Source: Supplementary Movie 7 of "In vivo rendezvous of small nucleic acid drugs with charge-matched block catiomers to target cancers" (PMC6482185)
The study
The authors mix small interfering RNA (siRNA) with a Y-shaped polymer, made of a positively charged poly(lysine) segment and two poly(ethylene glycol) arms, to form a small complex called uPIC. They test it as a way to carry siRNA through the blood of mice bearing tumours.

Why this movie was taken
It is one of three companion movies comparing naked siRNA, siRNA/uPIC (this one) and a commercial lipid nanoparticle. Human pancreatic cancer cells (BxPC3) expressing GFP were grown as a subcutaneous tumour, and pieces were placed in a dorsal skin fold chamber on a BALB/c nude mouse. The living mouse received Cy5-labelled siRNA/uPIC intravenously (24 µg siRNA) and was filmed by intravital confocal microscopy (20x objective). Left: merge; centre: GFP (green, cancer cells; GFP areas mark the cancer cell nests); right: Cy5-siRNA (red). Snapshots about every 30 min, 32 frames; the printed clock runs from 21 (apparently seconds) to 15:30:30 (h:min:s). Scale bar 100 µm.

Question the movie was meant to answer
Where is the Cy5 signal relative to the GFP-positive cells, and does its distribution or intensity change over time?

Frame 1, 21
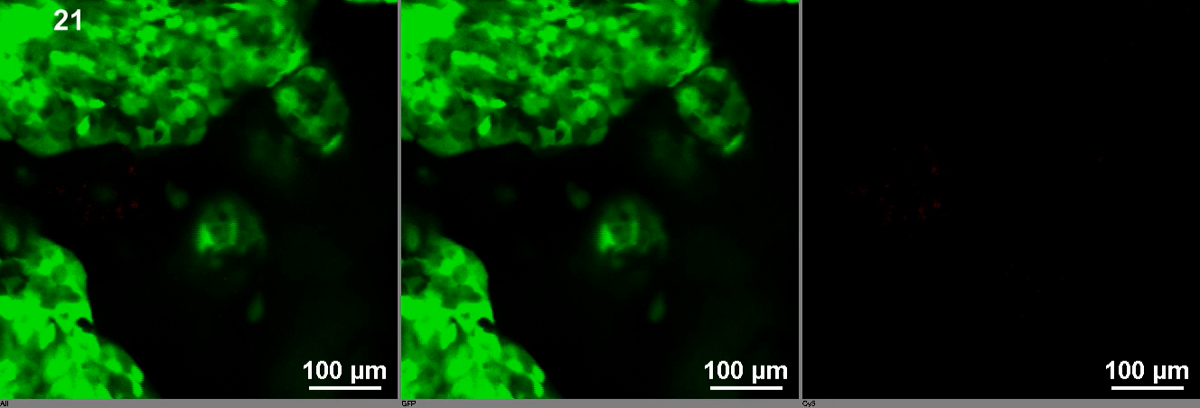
The BxPC3 cancer cells grow here as compact nests, their GFP filling tightly packed cell bodies with smooth outer borders. Two large nests and a few small islets are separated by a wide GFP-negative space, presumably host stroma of fibroblasts, matrix and vessels, none of which is labelled. GFP brightness varies from cell to cell, probably through uneven expression and depth; the blurred islets probably lie partly out of focus.

In BxPC3 xenografts, other work places most vessels in the stroma rather than inside the nests, often with pericyte cover. Blood-borne siRNA must therefore stay in circulation, cross the vessel wall, and move through matrix before reaching a cancer cell. Naked siRNA is usually degraded or filtered by the kidney within minutes. The uPIC's poly(lysine) binds the siRNA while its PEG arms limit protein and cell contact, in a complex probably small enough to leak through such vessels. The movie tests whether that cargo gets out and into the nests.

At 21 s, essentially none has arrived visibly: Cy5 outlines no vessel and fills no nest. The few faint specks in the stroma could be autofluorescent host cells, or a trace of early label. This frame serves as a near-baseline, although the clock's relation to injection is not stated.

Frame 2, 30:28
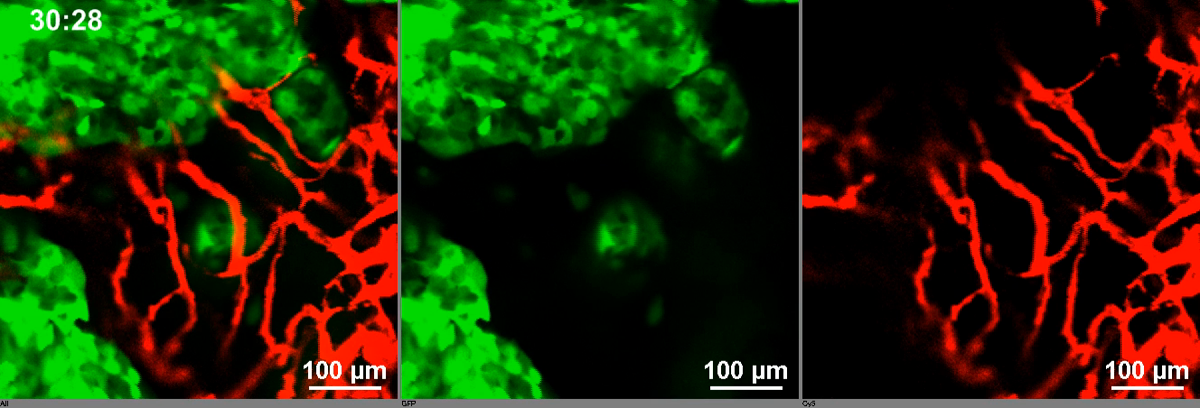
The tumour's blood vessels now carry the Cy5-siRNA. In half an hour the label has gone from almost absent to filling a branching, perfused network, so the 21 s frame was indeed a near-baseline. Blood flow alone would deliver it this fast, but naked siRNA is typically cleared within minutes. Strong vessel signal at 30 min therefore suggests that uPIC holds much of its cargo in circulation, although Cy5 cannot show whether the siRNA is still intact or complexed.

The vessels run through the GFP-negative stroma, dense far from the large nests and sparser beside them, and some pass along or across nest edges and an islet. This supports the stromal supply route. Most vessels keep sharp margins with dark tissue between them, so little cargo has visibly leaked out. Haze along the lower border of the upper nest could be early leakage or out-of-focus vessels. The nest interiors remain largely Cy5-negative, and their GFP pattern is essentially unchanged.

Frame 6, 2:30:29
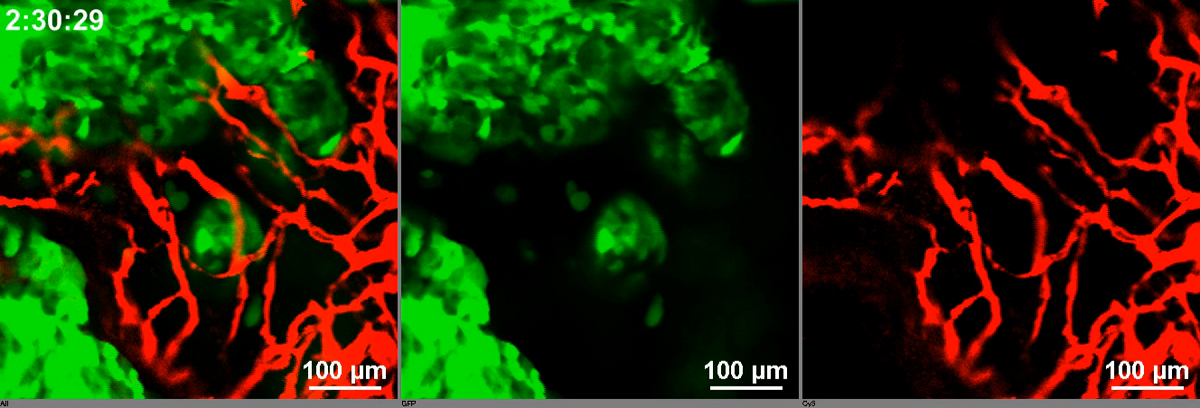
The tumour vessels still hold the Cy5-siRNA two hours later, so the cargo is staying in the blood far longer than naked siRNA normally would. The uPIC's PEG arms and siRNA-binding poly(lysine) probably slow its degradation and renal loss. Most of the vessel signal is saturated, so a moderate fall in concentration could go unseen. One side branch dims at about 2 h and refills by 2:30, suggesting intermittent flow or movement of the tissue.

At 1 h a diffuse haze rises in the stroma between the two large nests, and more weakly between the upper nest and the islet; most of it has faded by 2:30. The GFP pattern barely changes while it rises, so out-of-focus vessels explain it poorly. A short, local leak that then disperses fits better: transient focal bursts of extravasation have been seen in other tumours (PMC6956809).

The stroma keeps little of this label, but along the lower nest's outer band a faint signal roughly triples from 30 min and turns from smooth to grainy, a first hint of cargo reaching cancer tissue. That nest's core, most of the upper nest and the islet away from its vessel remain Cy5-negative. The larger islet profile probably reflects a changed optical plane, not growth.

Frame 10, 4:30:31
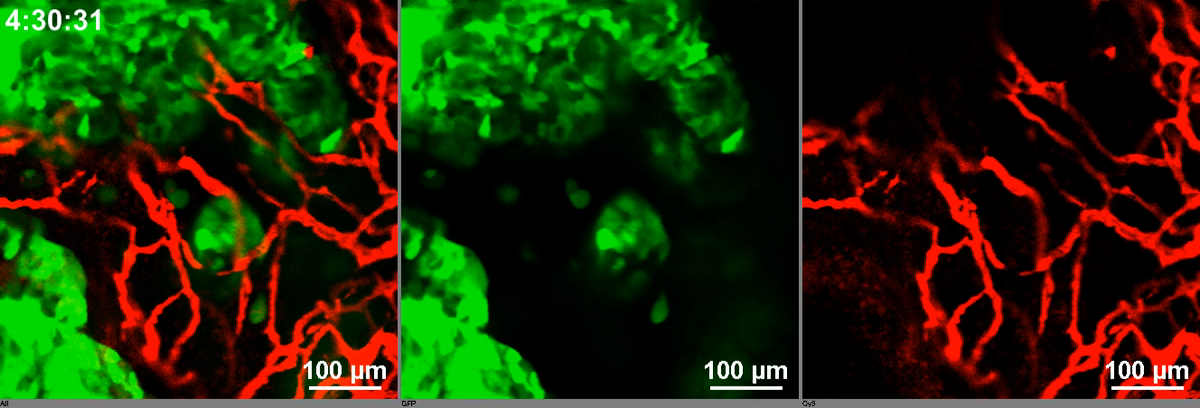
The tumour vessels are still circulating Cy5-siRNA at 4.5 h, but its blood level is probably beginning to fall. Thin branches dim and the dense network far from the nests becomes less saturated, gradually and across many vessels. That favours slow clearance over local changes in flow, although a slight focal shift contributes: some segments blur and a faint deeper vessel comes into view. The fine link beneath the islet has lost its continuity since about 3 h, through lost flow or movement out of the plane.

Meanwhile, the weak, grainy Cy5 signal in the lower nest's outer band nearly doubles since 2:30, and its grains now keep their layout from one half-hour to the next. Light from out-of-focus vessels would not hold such a fixed grain, so cargo that has left the vessels and is being retained in cancer tissue is the better reading, although cell uptake cannot be resolved. The stroma beside this nest also brightens slowly, as slow extravasation of a small, long-circulating carrier would predict. The first faint grain appears in the islet, while most of the upper nest stays Cy5-negative away from its vessels, and the GFP pattern is nearly stable.

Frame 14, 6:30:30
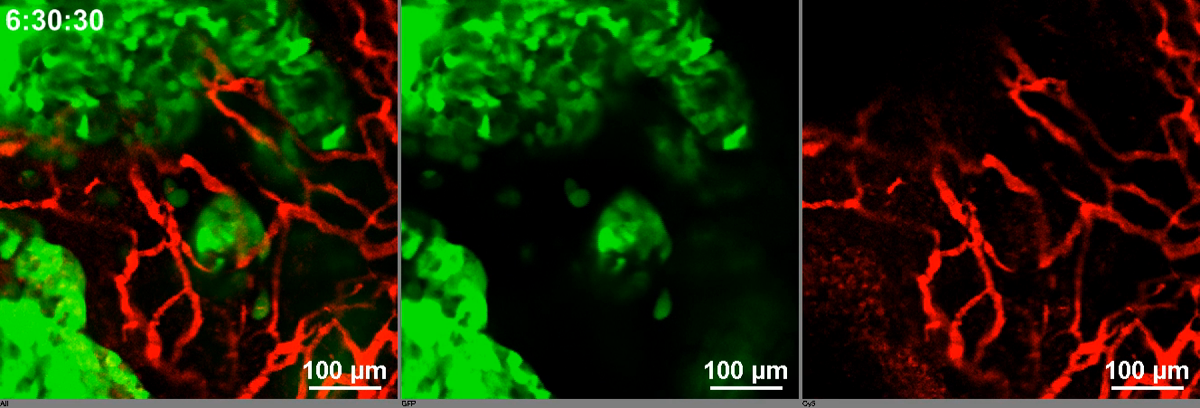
The Cy5-siRNA is now falling in the blood while rising in cancer tissue, so net transfer out of the vessels looks more convincing. Vessels dim gradually across the whole network, including wide ones that had looked saturated, with little change in GFP pattern. Over the same two hours, the grain in the lower nest's outer band brightens by more than half into coarser specks that overlap GFP, and the islet's faint grain about triples.

One leak is abrupt. At 5:30 a haze about 100 µm across, with a bright core, fills the stroma between the upper nest and the islet, where a short side branch has just lost its tip; by 6:00 the haze is nearly gone and the branch is back. The GFP pattern there hardly changes, so a brief rupture or burst of leakage from that vessel is likelier than a focal shift, though local tissue movement cannot be excluded. It leaves little lasting label, whereas the stroma beside the lower nest holds a low, steady haze, probably from slower leakage.

GFP bleed-through cannot explain the nest signal, since equally bright parts of the upper nest remain dark in Cy5. The specks could be cargo in endosomes, but cell surface, matrix or host macrophages remain possible. Most of the upper nest receives little, so delivery is uneven.

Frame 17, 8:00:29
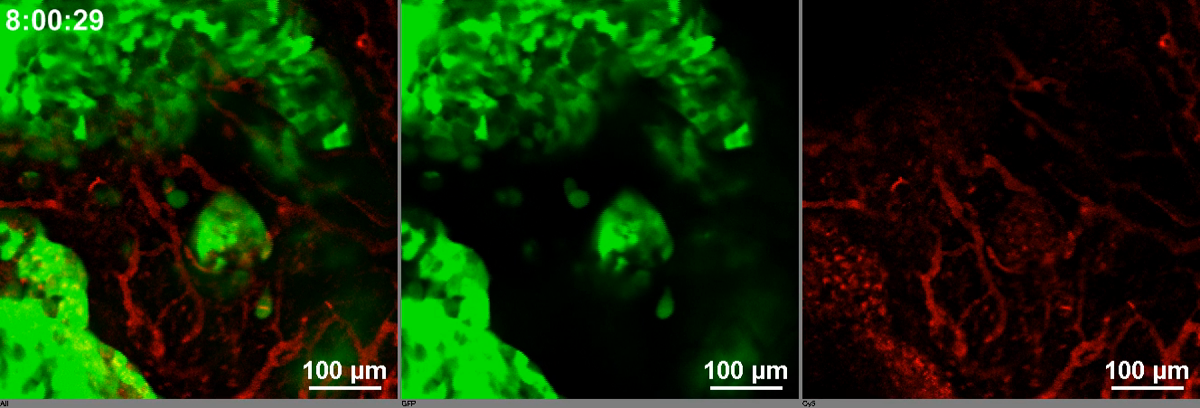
The blood is now losing its Cy5-siRNA quickly, while the cancer nests go on gaining it. Every visible vessel dims step by step over 90 minutes, wide trunks included, halving roughly every 55 minutes, and the finest branches almost vanish. The GFP pattern stays nearly steady and the lower nest's band still brightens by about a third, so bleaching or a focal shift cannot explain most of the loss. The drop probably looks abrupt partly because earlier vessel signal was saturated. Underneath, uPIC or siRNA released from it is probably being cleared, largely by kidney and liver.

The islet fills with fine Cy5 grain across its GFP-positive body, nearly doubling its label as its neighbouring vessels fade, which supports gradual entry of cargo rather than vessel blur. The lower nest's coarser specks would fit endosomal accumulation, although subcellular location is unresolved. The low stromal haze starts to fall with the vessels, as unbound cargo would, but scattered stromal specks outlast the vessel signal, perhaps in macrophages or vessel-wall cells. The upper nest gains only faint grain, mainly near its lower border, so delivery remains uneven.

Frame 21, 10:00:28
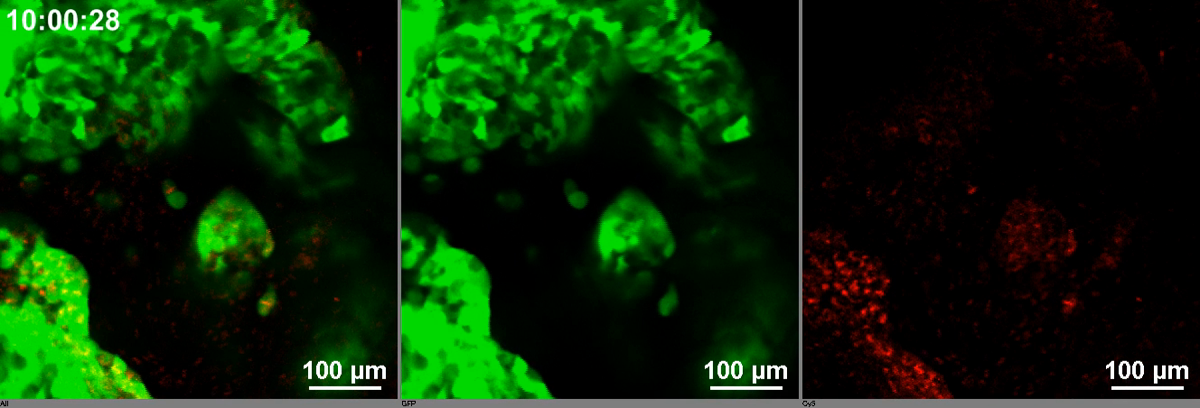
The circulating phase is essentially over, and the Cy5-siRNA that remains is held in tissue. Over 90 minutes, wide and fine vessels fade together, leaving barely a trace by 9:30 and none by 10 h. The network leaves no continuous outline, so little cargo stayed on the vessel walls. The diffuse haze in the stroma clears with it, while the cancer nests keep their label; clearance of whatever was free, in blood and interstitium, explains both best.

Uptake has also levelled off: the average signal in the lower nest's band and in the islet no longer rises. Within that steady total, the lower nest's Cy5 gathers into brighter patches overlapping GFP, as the fainter signal between them falls. At roughly 10 µm across, they are too large to be single endosomes; clusters of vesicles within cells would fit. Because the total is flat, concentration of label already in the nest is a likelier cause than fresh uptake or dye unquenching, although a slight focal shift late on may contribute. The patches form a band along the nest's outer margin, while its strongly GFP-positive core stays dark, suggesting limited penetration.

The upper nest remains sparse, and stromal specks persist but weaken by 10 h.

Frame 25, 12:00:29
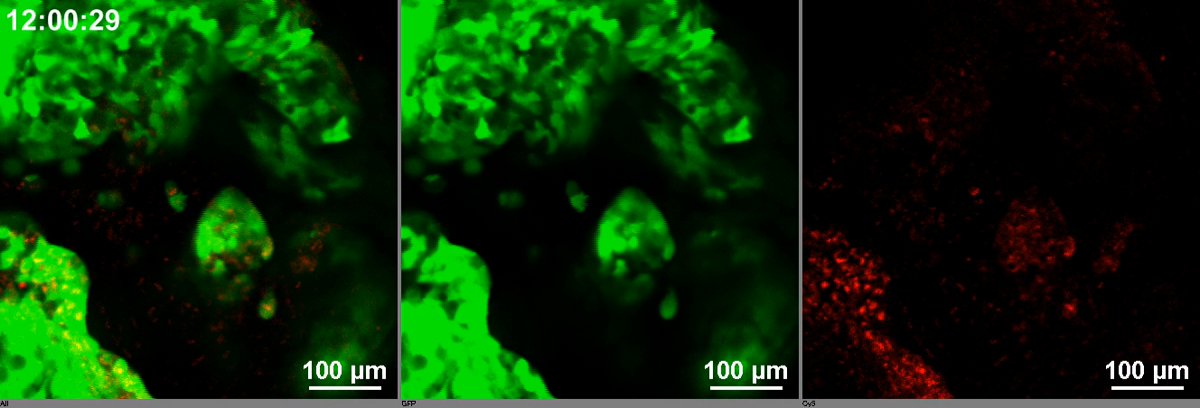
The tumour has settled into a retention phase: with the blood empty of visible label, its tissues neither gain nor lose much Cy5-siRNA over two hours. No vessel reappears, while the lower nest's patches and the islet's grain keep nearly the same brightness and layout. Label free in the interstitium would be expected to spread or wash out, so most is probably internalised or bound. Cy5 cannot show whether that siRNA is intact or has reached the cytosol.

Most of the strongest patches overlap GFP-positive cell bodies, and only a few lie in GFP-poor gaps within the lower nest, so cancer cells probably hold most of this label, with a small part perhaps in host cells or weakly expressing cancer cells. The dark core gains nothing obvious. Stromal specks persist but shift position between half-hour frames, unlike the nest patches, which would fit motile phagocytes, though faint signal and noise limit tracking.

One small, smooth GFP-positive body in the stroma brightens slightly, turns ragged at 11:30 and is spiky by 12 h, while the dimmer GFP-positive cell touching it keeps its smooth outline. A focal shift would have changed both, so blebbing or early death of that one cell is likely; a link to the siRNA cannot be inferred.

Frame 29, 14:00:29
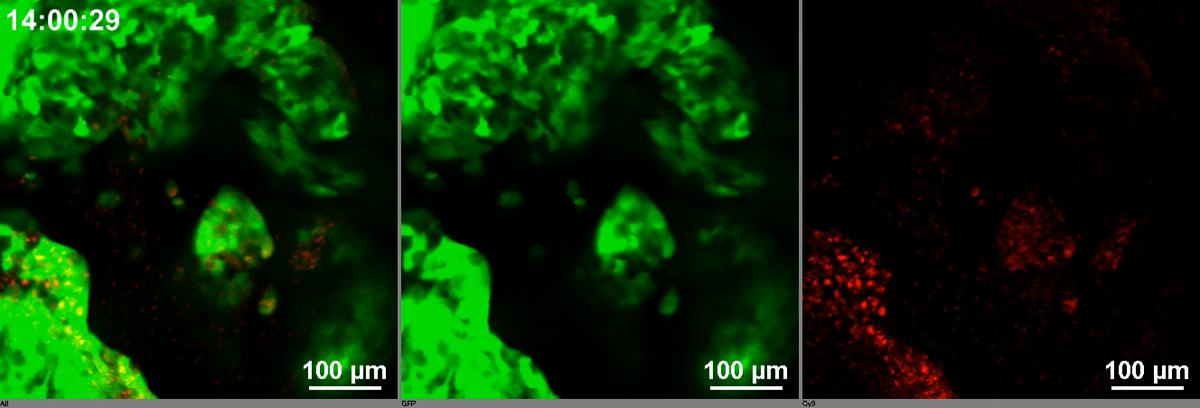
The tumour stays in its retention phase: its tissues hold their remaining Cy5-siRNA for another two hours, with no visible resupply from blood. The lower nest's patches and the islet's grain keep their layout and nearly their brightness, while the lower nest's core and most of the upper nest remain poorly labelled. That stability further favours cargo that is internalised or firmly bound, but a steady dye signal does not show intact or active siRNA.

A cluster beside the islet also persists in tissue with little GFP, so some retention probably lies outside the plane's cancer cells, perhaps in host cells.

The small stromal cell that turned ragged now breaks down. Between 12:00 and 12:30 its GFP-positive area halves and thin wisps of GFP appear beside it; by 14 h about a quarter remains as a lumpy remnant. The smooth cell touching it stays sharp and unchanged, so the loss is not a focal shift: cell death with shedding or engulfment of fragments fits best, though what triggered it is unknown. The bright Cy5 speck beside the remnant lies within the surviving cell, at the pole facing its dying neighbour, and was there before the breakdown. Fine Cy5 grain also shows in the remnant itself, so at this plane some single GFP-positive cells do appear to hold cargo.

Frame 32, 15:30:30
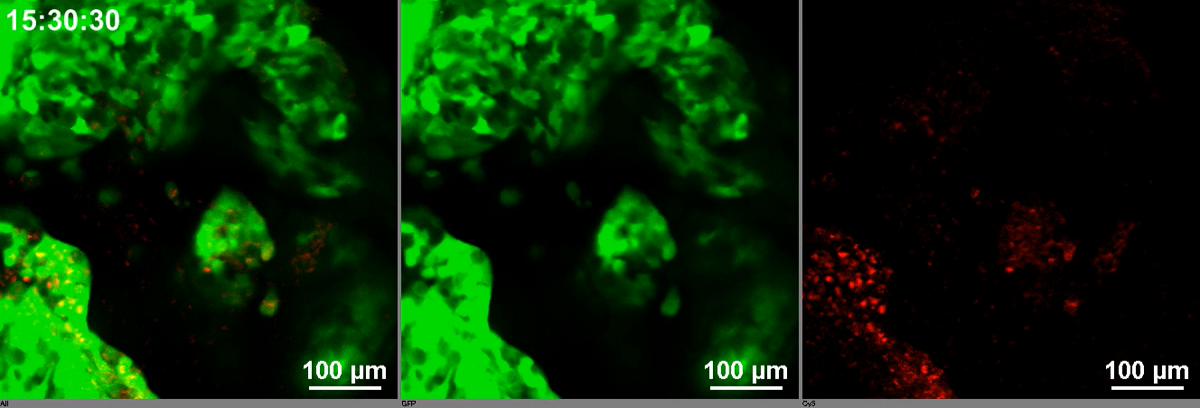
The tumour ends the movie still in retention: its vessels carry no visible label, while the lower nest and islet hold Cy5-siRNA that arrived hours earlier. The lower nest's patches keep their layout and most of their brightness, and its strongly GFP-positive core remains poorly labelled. All deposits are slightly fainter than at 14 h, by about a sixth in the lower nest, a fifth in the islet and a quarter in the cluster beside it. Slow washout or degradation could explain this, as could bleaching or slight focal drift. Against that trend, a spot at the islet's lower margin doubles in brightness at 14:30 and stays bright, perhaps as vesicles gather in one cell.

Dark gaps in the lower nest's GFP change shape slightly, which would fit slow cell rearrangement or small focal drift. The small dying stromal cell splits into separate small fragments at 14:30, and by 15 h these are faint, some still carrying Cy5, while the smooth cell beside it keeps its shape and its bright Cy5 speck. That completes a picture of fragmentation, without showing its cause.

Overall, uPIC cargo circulated for hours, then persisted unevenly in cancer nests, mainly near their margins. Whether this siRNA is intact, cytosolic or silencing its target remains unknown.

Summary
In this BxPC3 tumour, vessels in the GFP-negative stroma supply compact cancer cell nests, so blood-borne siRNA must leave the vessels and cross matrix to reach them. Cy5 was almost absent at 21 s, filled a perfused network by 30 min and remained saturated at 2:30. This fits uPIC protecting its siRNA from rapid degradation and renal loss, although carrier and cargo integrity are not visible. Vessel signal declined from about 4:30, halved about every 55 minutes between 6:30 and 8:00, and was gone by 10 h. Two brief stromal hazes, at 1 h and 5:30, fit local bursts of leakage that left little behind. Meanwhile grain built up slowly in the lower nest's outer band from about 2:30 and in the islet from about 4:30, levelling off near 8 h as the blood emptied: the opposite trend to that in blood, supporting slow extravasation and retention. By 10 h the lower nest's label had concentrated into patches without growing in total, probably vesicle clusters in cells. These largely persisted to 15:30 with slight fading. The lower nest's core and most of the upper nest stayed poorly labelled.

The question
Cy5 distribution and intensity both change clearly. At 30 min and 2:30 the label lies mainly in stromal vessels, outside or crossing the GFP-positive nests. At 8:00 dim vessels coexist with grain overlapping GFP in the lower nest and islet. From 10 h to 15:30 the vessel signal is gone and most remaining label overlaps GFP-positive cells, with less in GFP-poor gaps and stroma. The movie answers the question clearly at tissue level but only partly at cell level: overlap in one plane does not prove uptake. Early saturation also limits clearance estimates, and focal shifts limit comparison of fine detail. In the companion tumour movies, naked siRNA floods the stroma at 30 min but has almost gone by 1 h, leaving weak grain in some nests, and the lipid nanoparticle signal stays mainly outside the nests and is nearly gone by 4:30. These support a longer circulation for uPIC, but they are single tumours whose brightness cannot be compared directly.

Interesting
1. The lower nest gains the most label although few vessels touch it in this plane, whereas the upper nest, crossed by vessels, gains little. Leakiness, matrix or out-of-plane vessels could explain this. The unevenness is clear, its cause unknown. Z-stacks with vessel, pericyte and collagen labels would test it.

2. At 5:30 a haze about 100 µm across appears between the upper nest and islet just as a short vessel branch loses its tip; by 6:00 the haze is nearly gone and the branch restored. A transient vascular burst, as described in other tumours (PMC6956809), would fit, and its small lasting yield suggests that slow leakage delivered most cargo. I am sure of the event, less sure of the cause. Imaging every minute with a dextran tracer would test it.

3. One small GFP-positive stromal cell turns ragged at 11:30, loses half its area by 12:30 and splits into fragments by 14:30, while the cell touching it stays intact and holds a bright Cy5 speck throughout. Death of that cell is likely; a link to the siRNA is not shown. Stromal specks elsewhere shift between frames around 9 to 12 h but become steadier later, which could reflect motile phagocytes leaving or settling. Faster volumetric imaging with macrophage and caspase reporters, plus control siRNA and carrier-free controls, would test both.

